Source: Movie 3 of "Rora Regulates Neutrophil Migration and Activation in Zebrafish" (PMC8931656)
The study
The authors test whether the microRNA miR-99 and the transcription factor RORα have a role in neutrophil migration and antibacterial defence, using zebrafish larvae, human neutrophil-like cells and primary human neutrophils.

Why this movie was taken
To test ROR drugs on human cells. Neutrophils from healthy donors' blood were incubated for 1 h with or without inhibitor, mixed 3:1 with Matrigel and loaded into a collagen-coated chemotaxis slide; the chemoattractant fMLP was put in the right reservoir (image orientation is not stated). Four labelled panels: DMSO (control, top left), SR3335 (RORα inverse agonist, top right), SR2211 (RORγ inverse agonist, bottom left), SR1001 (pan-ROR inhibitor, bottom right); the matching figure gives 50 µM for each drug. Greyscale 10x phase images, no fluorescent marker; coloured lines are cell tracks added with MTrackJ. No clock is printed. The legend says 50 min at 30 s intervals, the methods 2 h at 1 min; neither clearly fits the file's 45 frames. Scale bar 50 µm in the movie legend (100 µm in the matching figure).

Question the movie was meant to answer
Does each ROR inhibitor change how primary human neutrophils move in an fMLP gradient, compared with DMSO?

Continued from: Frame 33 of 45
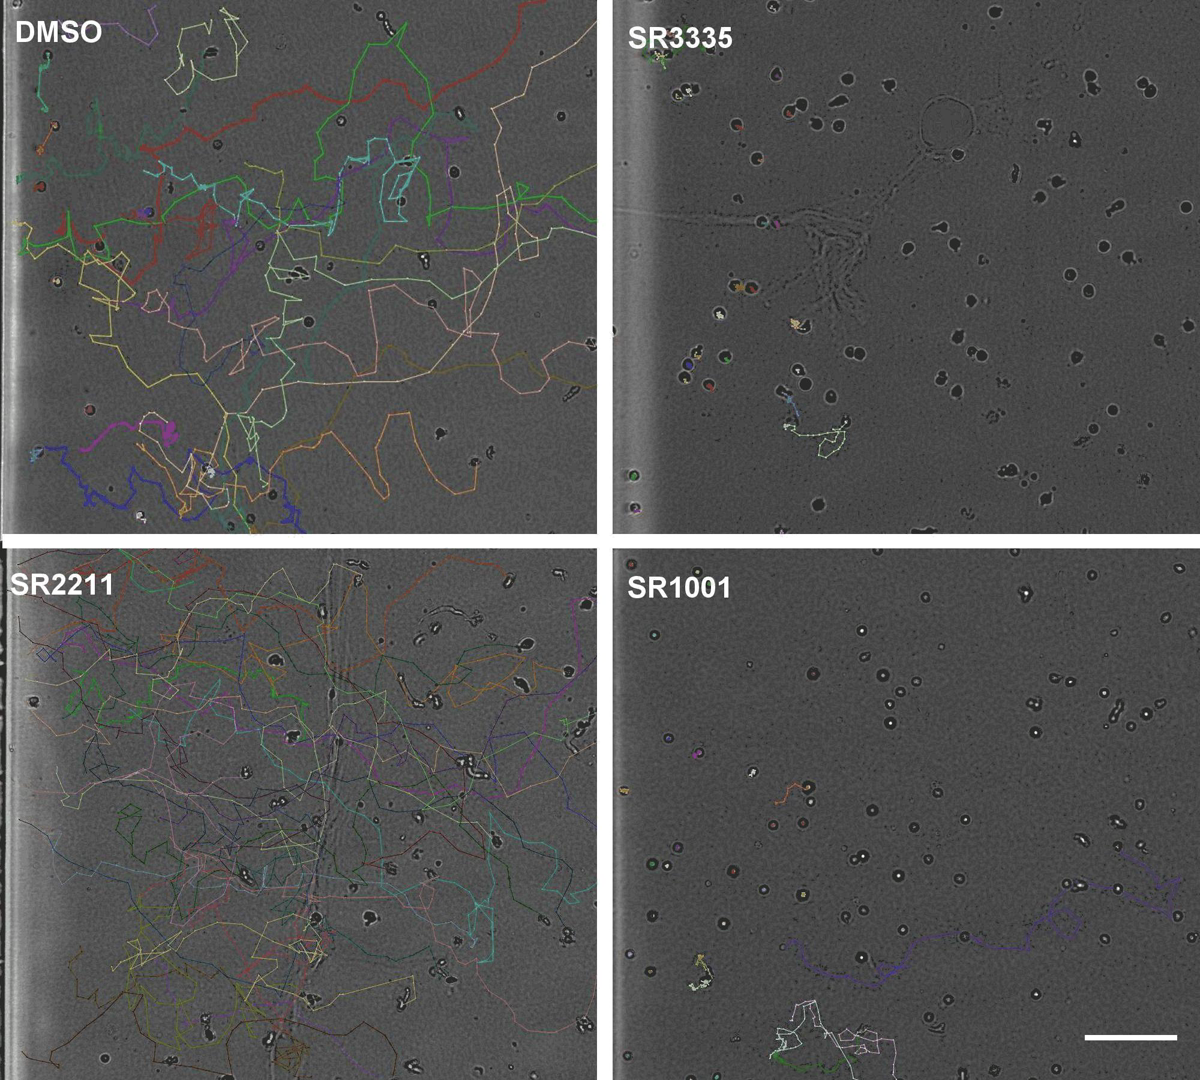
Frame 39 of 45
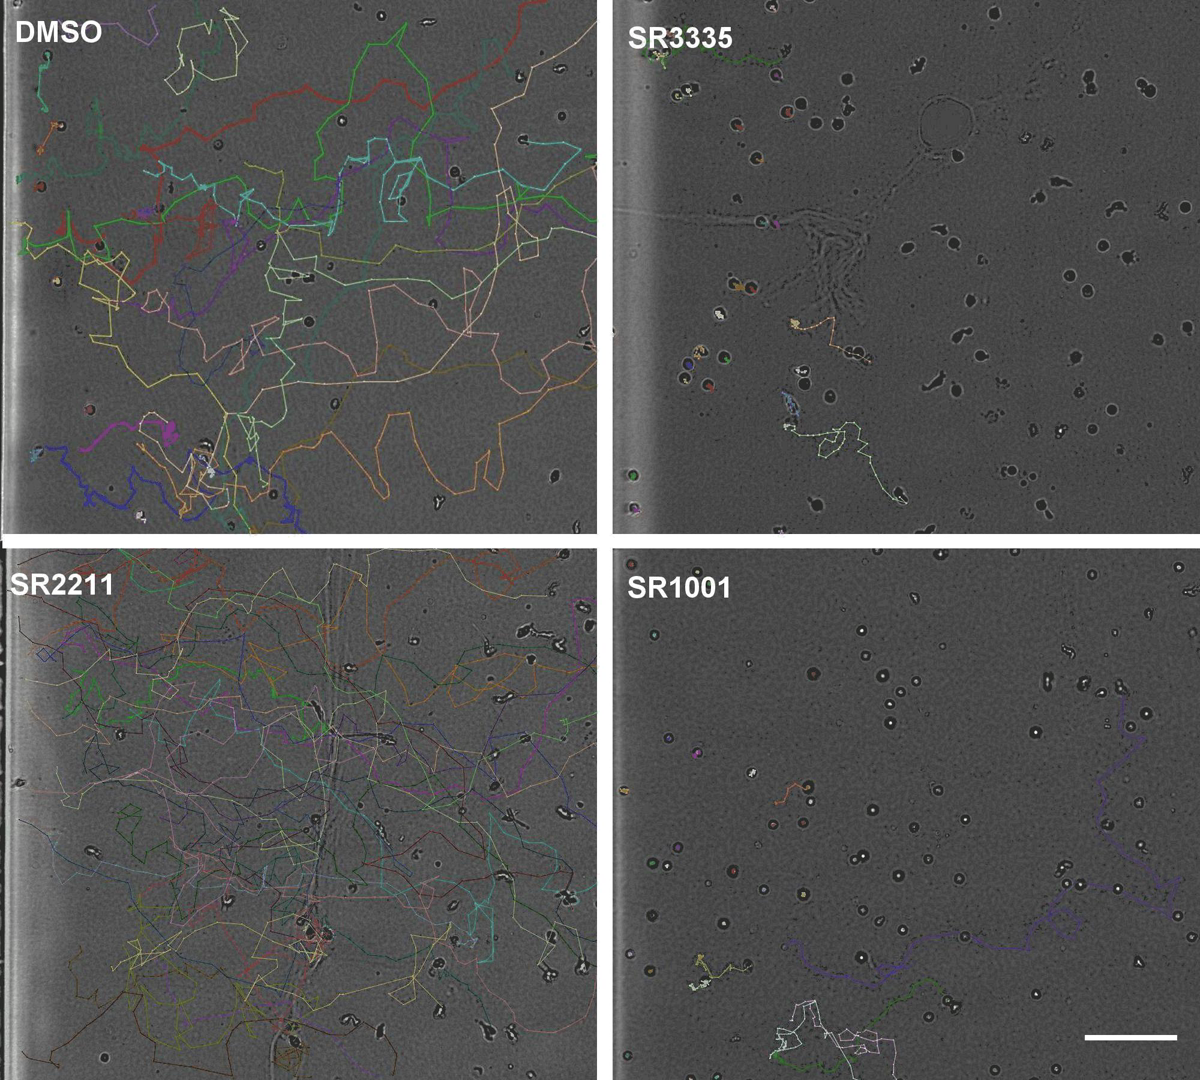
More SR3335-treated neutrophils are now crawling. The first runner stops circling and travels several cell widths diagonally inward, a second leaves a position it held throughout and moves inward, and a third near the chamber edge makes a longer inward run. Some untracked cells also creep by several cell widths, and about one cell in six now shifts per frame. Round neighbours stay put, so the gel is not carrying them. Their late start suggests slowed polarisation, partial recovery or late-arriving fMLP, and makes killing or complete block less likely. My "at least one" treated crawler was thus too few, though most cells still do not travel.

Remaining tracked DMSO cells keep running inward, one swinging back before leaving the field. SR2211 cells still lie mostly beyond the matrix fold, with the sixth of their number that remains near the edge; that zone has been sparse since about frame 24, and the DMSO edge zone has thinned likewise. Unbiased walkers should stay spread out, so this supports directed migration. A cell at the fold stretches thin across it, probably squeezing through or anchored by its rear.

In SR1001 the long-tracked runner turns and goes far along the edge, while two other tracked cells move inward. Most remain round and still.

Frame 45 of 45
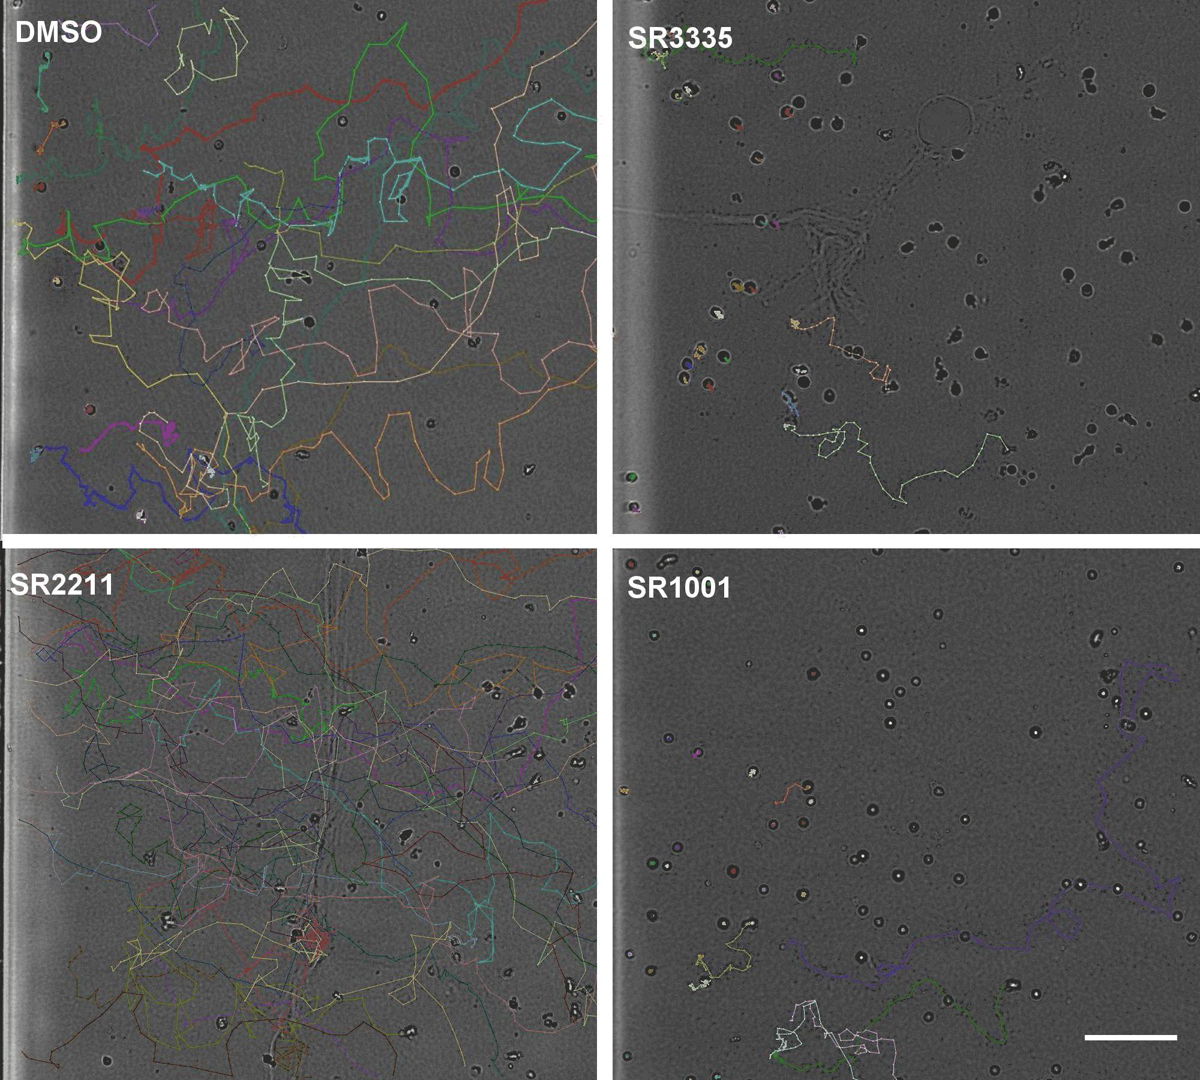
Control and SR3335 panels now look more alike than before, because the motile DMSO cells have left. The last long-tracked runner leaves the field, and mainly round, still cells remain, with under a third shifting per frame. Over the whole movie the difference holds: about three-quarters of the starting positions empty in DMSO and more in SR2211, against about a quarter in SR3335 and two-fifths in SR1001. In SR2211, several cells appear in turn at the sparse chamber edge and advance inward, so migration is still being fed from that side. The thin cell at the fold does not stay stretched, but one tracked cell keeps weaving in a small patch at its lower part, probably held by matrix or contacts.

In SR3335 the first runner turns sharply and continues inward, and the edge runner also advances, while the second stalls and zigzags. An untracked cell that had long deformed in place now crawls inward too. Treated cells that polarise can thus sustain crawling. In SR1001, one tracked cell moves inward and then turns, while the long-tracked runner turns and backtracks.

The drugs thus seem chiefly to cut the fraction of cells that polarise, consistent with a RORα contribution. In all four panels, cells that do travel go mostly inward, which fits chemotaxis if the source lies on that side. Toxicity, off-target effects at 50 µM and unequal fMLP exposure remain possible.

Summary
Human neutrophils in this gel crawl in amoeboid fashion. From other work, fMLP acts through FPR1 to build an actin-rich front while myosin contracts the rear. No clock is printed, so I time events by frame. Fifty minutes over 45 frames would be about 67 s each. With the legend's 50 µm bar, round cells measure about 6–8 µm and moving DMSO and SR2211 cells step about 10 µm per frame, both plausible for neutrophils; a 100 µm bar would double both.

At frame 1, SR2211 cells were already mostly irregular or elongated, whereas the other panels were mainly round. In frames 1–10, about half of DMSO cells and over four-fifths of SR2211 cells shifted per frame, against about a fifth in SR1001 and one in twenty in SR3335. By frames 16–19, some DMSO and SR2211 cells held a heading over several steps, and SR2211 cells crossed the matrix fold. SR3335 cells mainly deformed in place until frames 21–24, when a tracked one began crawling; three tracked and some untracked cells had travelled by frame 39. By frame 45, most motile DMSO cells had left the field, the edge zone was sparse in DMSO and SR2211, and round, still cells dominated all panels but SR2211.

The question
The movie answers this in large part. SR3335 strongly and SR1001 more moderately reduce the share of moving neutrophils, whereas SR2211 cells move more than DMSO; frames 5, 10, 20 and 45 show this best. About 73% of starting positions emptied in DMSO, 85% in SR2211, 41% in SR1001 and 27% in SR3335. The main difference is how many cells travel, though treated movers also take shorter steps. Cells that travelled from the middle of the field went inward in 35 of 39 DMSO, 50 of 62 SR2211, 19 of 20 SR1001 and 9 of 9 SR3335 paths, with no consistent bias along the edge in the first three. Migration is therefore directed, and treated movers are not visibly less directed. This fits chemotaxis toward fMLP, but the source's side in the image is unstated and there is no gradient-free control. RORα supporting motility is consistent with this, not proven. Each drug has one field, SR2211 cells began more polarised, and toxicity, off-target effects at 50 µM or unequal fMLP exposure remain possible. In the study's zebrafish movie, SR3335 tracks also look shorter than DMSO or SR2211 tracks.

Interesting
1. Treated neutrophils seem to split into still cells and able, directed crawlers. RORα activity might affect the threshold for polarising more than gradient sensing. Confidence is moderate for the split, low for the cause. Track every cell across doses and donors, with viability dye and Rac or actin reporters, and repeat with RORα knockdown in neutrophil-like cells.

2. SR3335 cells start late: the share shifting per frame rises from about 5% to 17%, and long runs begin after frame 20. Drug loss, slow polarisation or late-arriving fMLP could explain this. Confidence is high for the timing, low for the cause. Test with drug washout or continuous drug, a fluorescent gradient tracer and uniform fMLP.

3. SR2211 neutrophils are polarised from frame 1 and repeatedly form temporary groups and long, thin bodies. Some thin bodies look like single cells with an unretracted rear; in other work, impaired uropod retraction elongates neutrophils this way (PMC9630475). RORγ inhibition might prime them, or handling, matrix adhesion or earlier fMLP exposure might; LTB4 relay or chance could cause the grouping. Confidence is high for the shapes, low for the mechanism. Image before fMLP, label membrane and myosin, add LTB4-receptor blockers, and compare contacts with simulated random walkers.

